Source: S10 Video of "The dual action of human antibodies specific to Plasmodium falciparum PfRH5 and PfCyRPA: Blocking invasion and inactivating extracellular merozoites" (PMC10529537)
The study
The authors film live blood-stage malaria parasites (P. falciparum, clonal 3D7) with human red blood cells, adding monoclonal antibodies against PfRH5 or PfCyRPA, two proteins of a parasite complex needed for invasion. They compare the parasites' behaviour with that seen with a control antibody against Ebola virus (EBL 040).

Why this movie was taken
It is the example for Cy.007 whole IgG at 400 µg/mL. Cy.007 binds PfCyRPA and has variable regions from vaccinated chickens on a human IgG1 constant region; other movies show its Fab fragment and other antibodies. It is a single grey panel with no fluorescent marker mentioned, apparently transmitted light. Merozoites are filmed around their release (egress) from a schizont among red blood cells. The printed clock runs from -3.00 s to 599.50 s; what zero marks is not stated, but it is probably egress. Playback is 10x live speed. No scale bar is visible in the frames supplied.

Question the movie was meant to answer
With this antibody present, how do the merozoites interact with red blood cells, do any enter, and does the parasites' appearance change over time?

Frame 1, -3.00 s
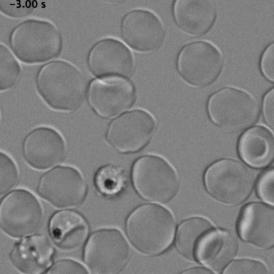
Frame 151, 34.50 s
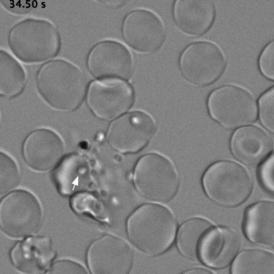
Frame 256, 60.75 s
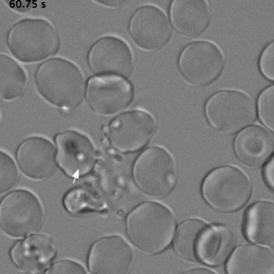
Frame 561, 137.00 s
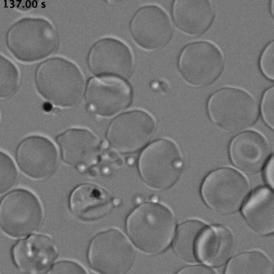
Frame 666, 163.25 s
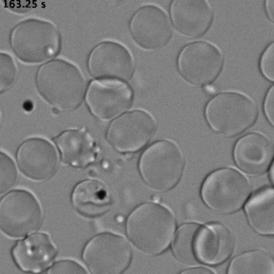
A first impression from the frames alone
Apparent entry after a long hold and two separate bouts of host deformation, with Cy.007 IgG at 400 µg/mL. Seen: the host folds from about 22 s, relaxes by about 47-61 s with the arrowed merozoite in place, then buckles more violently at about 64-73 s. The merozoite then dims in place at about 79-87 s. Known: deformation precedes the RH5-CyRPA step and usually relaxes before entry. Inference: the second, stronger bout may be a repeated attempt after a first one failed because CyRPA was partly blocked. Ordinary variation in one parasite, or deformation by neighbouring merozoites, is also possible.

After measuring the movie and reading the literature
Red cell buckles twice before one parasite enters
In one filmed event with an antibody against the invasion protein CyRPA, a malaria parasite stays on a red blood cell for about a minute while the cell buckles, partly relaxes and buckles again before the parasite appears to enter; the cause of the second buckling is untested, and repeated buckling is already described.

The tests that would decide the cause could not be run: bouts per contact in many control and antibody egresses, a calcium signal, and assignment of force to one parasite. What follows is one event, 1 of 1 in the single Cy.007 IgG movie.

A malaria merozoite usually deforms its red cell, pauses a second or two, and slides in over about ten seconds. Here the arrowed parasite is marked on its host from 17 s and fades from about 78-80 s. Host relief rises from about 4 to 41 at 37 s, falls to about 14-20 between 50 and 63 s, and rises again from 64 s as the cell folds nearly edge-on. A third rise at 80-82 s overlaps the fading. A distant cell stays flat. So the two bouts are seen, but the lull is partial, and whether the second is stronger depends on the measure (33 v 41 by ridge, 84 v 73 by range).

Entry is well supported: contrast drops from 69 to 8 between 79.5 and 86 s, the host spikes from about 137-163 s, and a ring-like body appears later. The S10 legend says no invasion was seen, which conflicts with the arrowed event.

The mechanism is untested. Against a lone retry: relief rises at 7-15 s, before the arrowed contact; neighbours share the crease in bout two; relief remains high as fading starts. Against new neighbours as the cause: the rim count was 10.9 in both lull and bout two, though it is crude. The folded infected neighbour shows no matching second bout. Other movies: a crowded cell in S7 clearly folds, relaxes and refolds without entry seen, S6 partly does, and S1, S11 and S9 do not (1 clear and 1 partial of 5). The controls lack a comparable crowded long contact, so they do not show that the antibody matters.

The source paper reports the long hold: pre-invasion 110.7 v 39.8 s in control, although deformation time alone was not significantly different from control. It scores duration and grade, not bouts. Fig 4 and S1, S3, S4 were not opened. Repetition is known: deformation in multiple waves, and multiple rounds of strong deformation with repeated, unsuccessful attempts when PCRCR is impaired (PMC9712106, the nearest paper opened). At most, one possible successful retry under a CyRPA antibody remains as new. I score it low.

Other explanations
(1) Arrowed parasite alone failed once because CyRPA was partly blocked, then retried: about 12%. For: it stayed attached and faded within 5-15 s of later bouts; repeated attempts are documented when PCRCR is impaired; no new arrivals detected at bout two. Against: neighbours in the same crease; relief rises before its contact; relief stays high (28-32 at 79.5-82 s) while it already fades, so there is no clean quiet pause before entry; waves also occur in the general description of invasion without CyRPA antibody; one event, no calcium. (2) Neighbours alone caused bout two: about 15%. For: rim merozoites; S7 cell. Against: count did not rise at bout two, although merozoites already attached would not raise it; arrowed parasite sits in the crease. (3) Tumbling or pull from adjacent infected cell or debris: about 3%. For: that cell looks folded from about 22 to 87 s and opens as the host flattens. Against: no matching second bout in its relief (42-48 from 62 to 76 s). (4) Focus, illumination or display artefact: under 1%; distant cell flat.

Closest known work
Nearest: PMC9712106 (opened, passages read). Loss of PfRh5, PTRAMP or CSS gives rounds of increasing and decreasing contact during unsuccessful attempts; blocking nanobodies lengthen total deformation, 'consistent with merozoites mediating rounds of deformation in repeated attempts to invade'; 'merozoites are capable of multiple rounds of strong deformations'. Same: repeated strong deformation with impaired PCRCR. Differs: unsuccessful attempts, knockouts and nanobodies, light-sheet. PMC4344246 (opened, passages read): deformation 'can occur in multiple waves'; no CyRPA antibody in passages read. PMC10529537 (source, opened): long hold, not bout number. PMC5349848, PMC6594224: search results only. Left as new: at most one possible successful retry under a CyRPA IgG, cause untested.

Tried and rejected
The range measure is contaminated by pigment; the ridge measure under-reads an edge-on cell; they disagree on which bout is stronger. Automatic arrow finder failed in other movies. S6, S7, S1 traces use rough fixed paths: S7 falls falsely when edge-on at 54-60 s; its 95-125 s rise and the S1 rise after 130 s were not checked by eye and are not used. Rim-blob count is unvalidated and does not separate the rivals. S9 was checked only on sampled frames.

